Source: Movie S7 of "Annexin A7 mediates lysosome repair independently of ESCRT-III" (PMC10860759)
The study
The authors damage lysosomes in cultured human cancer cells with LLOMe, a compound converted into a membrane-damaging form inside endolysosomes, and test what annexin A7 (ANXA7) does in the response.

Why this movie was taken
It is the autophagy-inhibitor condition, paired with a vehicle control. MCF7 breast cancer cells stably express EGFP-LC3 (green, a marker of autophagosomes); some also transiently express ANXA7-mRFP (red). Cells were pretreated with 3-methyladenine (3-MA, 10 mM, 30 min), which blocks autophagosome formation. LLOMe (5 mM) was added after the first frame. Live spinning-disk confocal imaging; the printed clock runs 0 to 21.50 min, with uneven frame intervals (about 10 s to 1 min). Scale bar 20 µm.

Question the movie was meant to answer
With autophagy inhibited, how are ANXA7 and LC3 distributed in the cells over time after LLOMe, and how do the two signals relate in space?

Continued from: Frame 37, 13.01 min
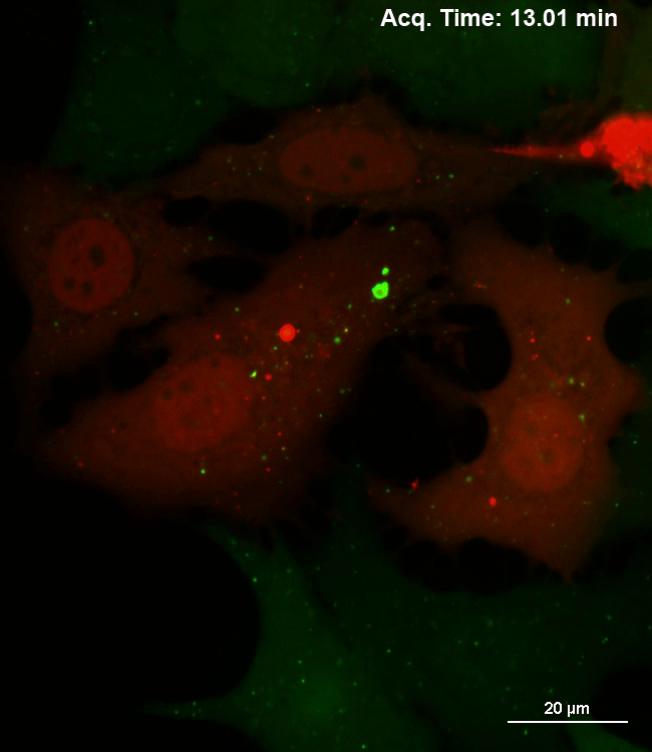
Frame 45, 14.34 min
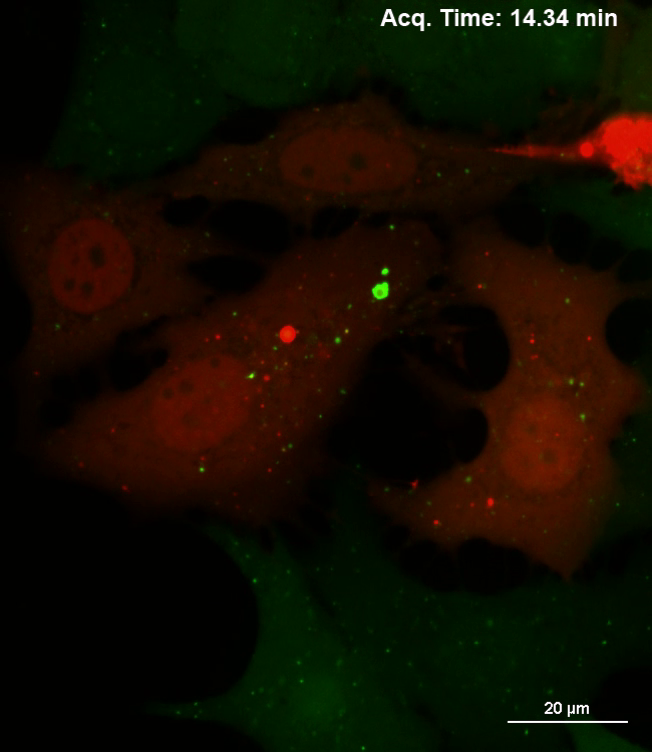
ANXA7 continues to gather on isolated structures, still one at a time rather than as a lysosome-wide wave. In the right-hand cell, a punctum appears at about 13.7 min, nearly 10 µm from the cell's shrunken ANXA7 body, and brightens steadily in place over half a minute. Another, about 6 µm from the patch on the edge facing the central cell, brightens in place between about 13.3 and 14.3 min. One at the central cell's outer edge also grows late in the interval. Gradual brightening at a fixed place fits soluble ANXA7 binding a membrane better than a preloaded vesicle moving in, and the scattered timing would fit lysosomes breaching independently. A slow rise of a vesicle into the focal plane remains possible. In the upper cell, ANXA7 puncta and several LC3 dots fade together, which suggests focus or movement rather than ANXA7 release.

The new ANXA7 puncta lack evident LC3, and LC3 shows no burst, so the two responses remain largely separate. The LC3 dot beside the central nucleus shifts only about half a micrometre, still apart from its ANXA7 neighbour. The dual-signal dot persists, and the large LC3 body still has no ANXA7 rim.

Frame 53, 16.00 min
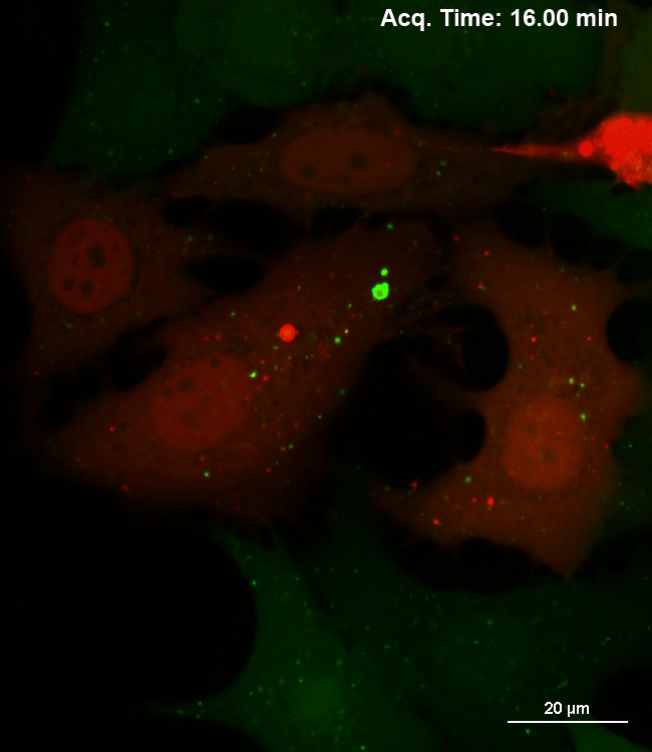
ANXA7 is now being added to several structures in the right-hand cell, though not to lysosomes cell-wide. At about 15.0 min a punctum without evident LC3 appears at the corner of this cell nearest the central cell's tip, about 6 µm from an older one, and persists. A bright one appears at its far edge and several fainter ones in its cytoplasm by 16 min. Isolated lysosomes leaking at different times could explain this, although vesicles entering the focal plane remain possible.

On one of the two LC3 dots just above this cell's nucleus, ANXA7 roughly doubles within the last half minute while its LC3 changes little. The neighbouring LC3 dot gains much less, so refocusing alone is a weak explanation; ANXA7 may be joining an LC3-positive membrane, or an ANXA7 vesicle may have docked against it. A second LC3 dot, farther above the nucleus, moves just over 1 µm and still reads mainly as LC3.

Elsewhere the markers stay mostly apart. LC3 shows no abrupt burst, consistent with 3-MA, but in the untransfected lower cell its dots are slowly becoming more numerous around the nucleus. The large LC3 body keeps its dim centre without an ANXA7 rim.

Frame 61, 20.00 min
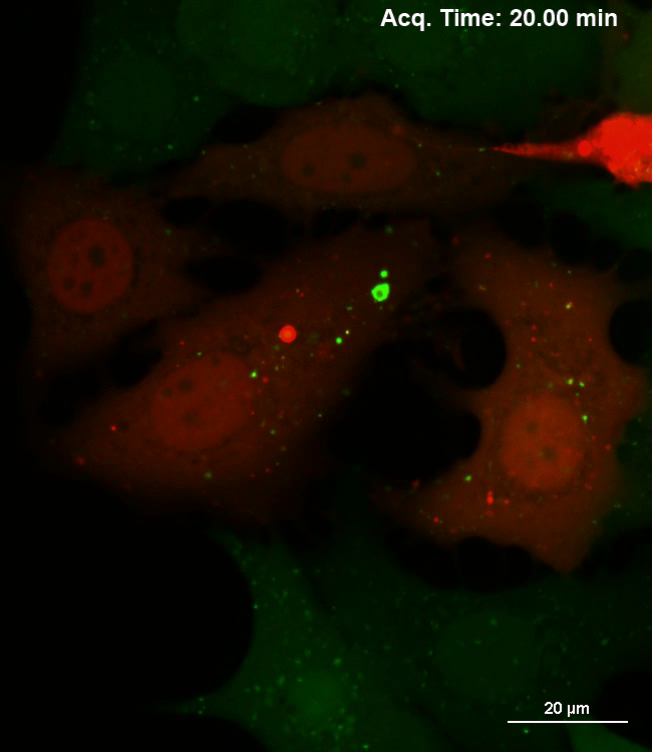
ANXA7 is accumulating on many more small structures in the right-hand cell, whose cytoplasmic puncta rise from about a dozen at 16 min to about twenty. Most lack evident LC3. The gain is larger than at a similarly high focal plane earlier, near 10 min, so it is probably real recruitment to leaking lysosomes or other vesicles. Some older puncta dim meanwhile, through defocus or release.

A few structures now carry both markers. The LC3 dot well above the nucleus gains an ANXA7 spot that stays against it from about 19 min, within about half a micrometre, so a docked vesicle or a shared damaged membrane would look alike. One of the two dots just above the nucleus also stays mixed.

In the central cell, the outer-edge ANXA7 punctum, which had faded by 16 min, brightens strongly in the same place at 17.5 min and is dim again by 20 min. Renewed leakage could do this, as could vertical movement.

LC3 dots keep multiplying around the nucleus of the untransfected lower cell, without a comparable rise in the right-hand cell. LC3 lipidation is therefore not fully blocked; direct lipidation on damaged lysosomes or incomplete 3-MA inhibition could both explain it. The large LC3 body's centre darkens further, still without an ANXA7 rim.

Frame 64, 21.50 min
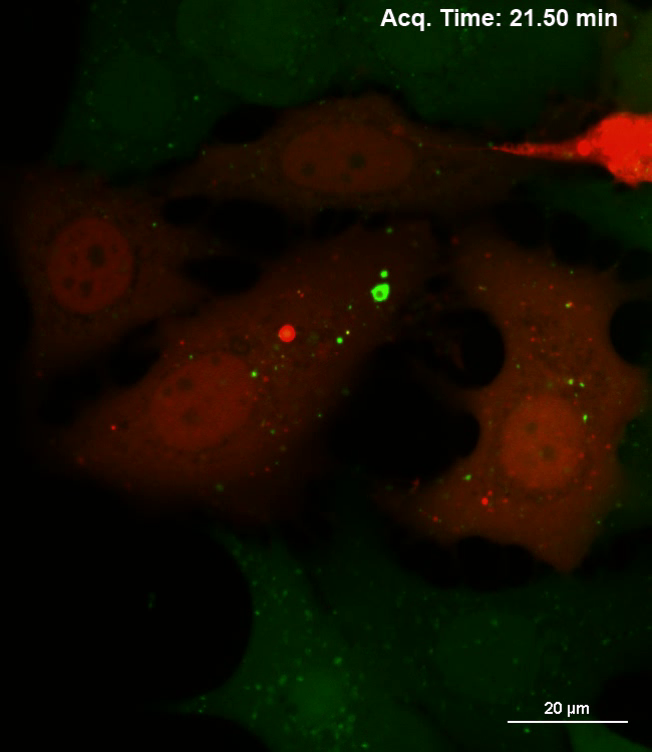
By the end of the movie, the cells show more ANXA7 puncta than at any earlier stage in the right-hand cell, about twenty, yet most ANXA7 stays diffuse and the response remains uneven. The upper cell's ANXA7 puncta are no longer visible. A rising focal plane contributes, but release from resealed membranes cannot be excluded.

In the right-hand cell, the shrunken ANXA7 body below the nucleus separates by about 1 µm from a smaller punctum during the last half minute. It keeps its signal and lacks evident LC3, so it behaves like an intact mobile vesicle or particle.

ANXA7 and LC3 still mostly occupy separate structures. The upper LC3 dot in this cell keeps an ANXA7 spot against it, and one of the dots just above the nucleus still carries both, while the LC3 dot beside the nucleus remains mainly LC3. These few overlaps exceed what random placement would give, so some damaged or docked membranes probably bear both.

LC3 dots have clearly multiplied around the nucleus of the untransfected lower cell, from about 9 at 10.8 min to 24, so LC3 lipidation goes on despite the stated 3-MA. The large LC3 body never gains an ANXA7 rim. ANXA7 puncta can form without detectable LC3, though without a lysosomal marker their link to damage remains an inference.

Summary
LLOMe is polymerised inside endolysosomes until their membranes leak. Escaping calcium can then hold ANXA7 on acidic lipids, while LC3 joins membranes only once lipidated. Until about 5.5 min, ANXA7 stayed diffuse in cytoplasm and nucleus, apart from a few preexisting bodies and dots. From 6 to 7.5 min, single ANXA7 puncta appeared in the upper cell and brightened in place, and others followed at cell edges by 9.6 min. In the right-hand cell, puncta accumulated one by one from about 12 min, to about twenty by 21.5 min. Refocusing near 9.6 and 10.8 min and slow drift make some changes uncertain, but this gain exceeds what a similar focal plane showed at 10.2 min. Most ANXA7 stayed soluble, and the upper cell's puncta faded by the end. LC3 showed no abrupt burst, but its dots slowly multiplied around the nucleus of the untransfected lower cell. The large, preexisting LC3 body became a clear ring without an ANXA7 rim.

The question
The movie answers partly. Under the stated 3-MA condition, ANXA7 still forms puncta, sparse at first and numerous in one cell late (6.0, 13.01 and 21.50 min). LC3 is mostly diffuse, with mobile dots, a late rise in the lower cell and one large body. The signals are largely separate: the central cell's two large bodies do not share a marker convincingly, and most new ANXA7 puncta lack evident LC3. A minority of dots carry both, more than random placement would give, including a small central dot and two in the right-hand cell; close apposition could explain some. ANXA7 can thus form puncta without detectable LC3. This movie has no lysosomal marker, but in a companion movie with the same LLOMe dose (S3), many ANXA7 puncta carry the damage marker GAL3 and multiply from about 7 min, so the timing fits leaking lysosomes. The vehicle movie (S6) shows many more LC3 dots by 9 min, as expected if 3-MA suppresses LC3 here. One field each and unequal expression keep that comparison qualitative.

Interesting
1. The right-hand cell's ANXA7 body shrinks from about 2.8 to 1.6 µm between 5 and 9.6 min and to about 1.2 µm by 10.8 min, while the central cell's body keeps its size. Refocusing does not restore it. It may be a lysosome losing content or a dissolving aggregate. Confidence is moderate for the change, low for the cause. Test: z-stacks with LAMP1 and a luminal dextran.

2. The large LC3 body changes from apparently filled to a ring by 13 min, and its centre darkens further to 21.5 min. LC3 may coat a swelling vesicle or lose luminal signal; focus could contribute. Confidence is moderate. Test: LAMP1 labelling, correlative electron microscopy and a lipidation-deficient LC3.

3. LC3 dots rise from about 9 to 24 in the untransfected lower cell between 10.8 and 21.5 min despite 3-MA, but not in the right-hand cell. This could be direct lipidation on damaged lysosomes, which in other cells resists VPS34 inhibition [PMC10561555], or incomplete inhibition; whether ANXA7 expression matters is a guess. Confidence is good for the rise, low for the cause. Test: z-stacks comparing ATG13 loss (blocks canonical autophagy) with ATG16L1 K490A (blocks V-ATPase-dependent direct lipidation), with and without ANXA7.

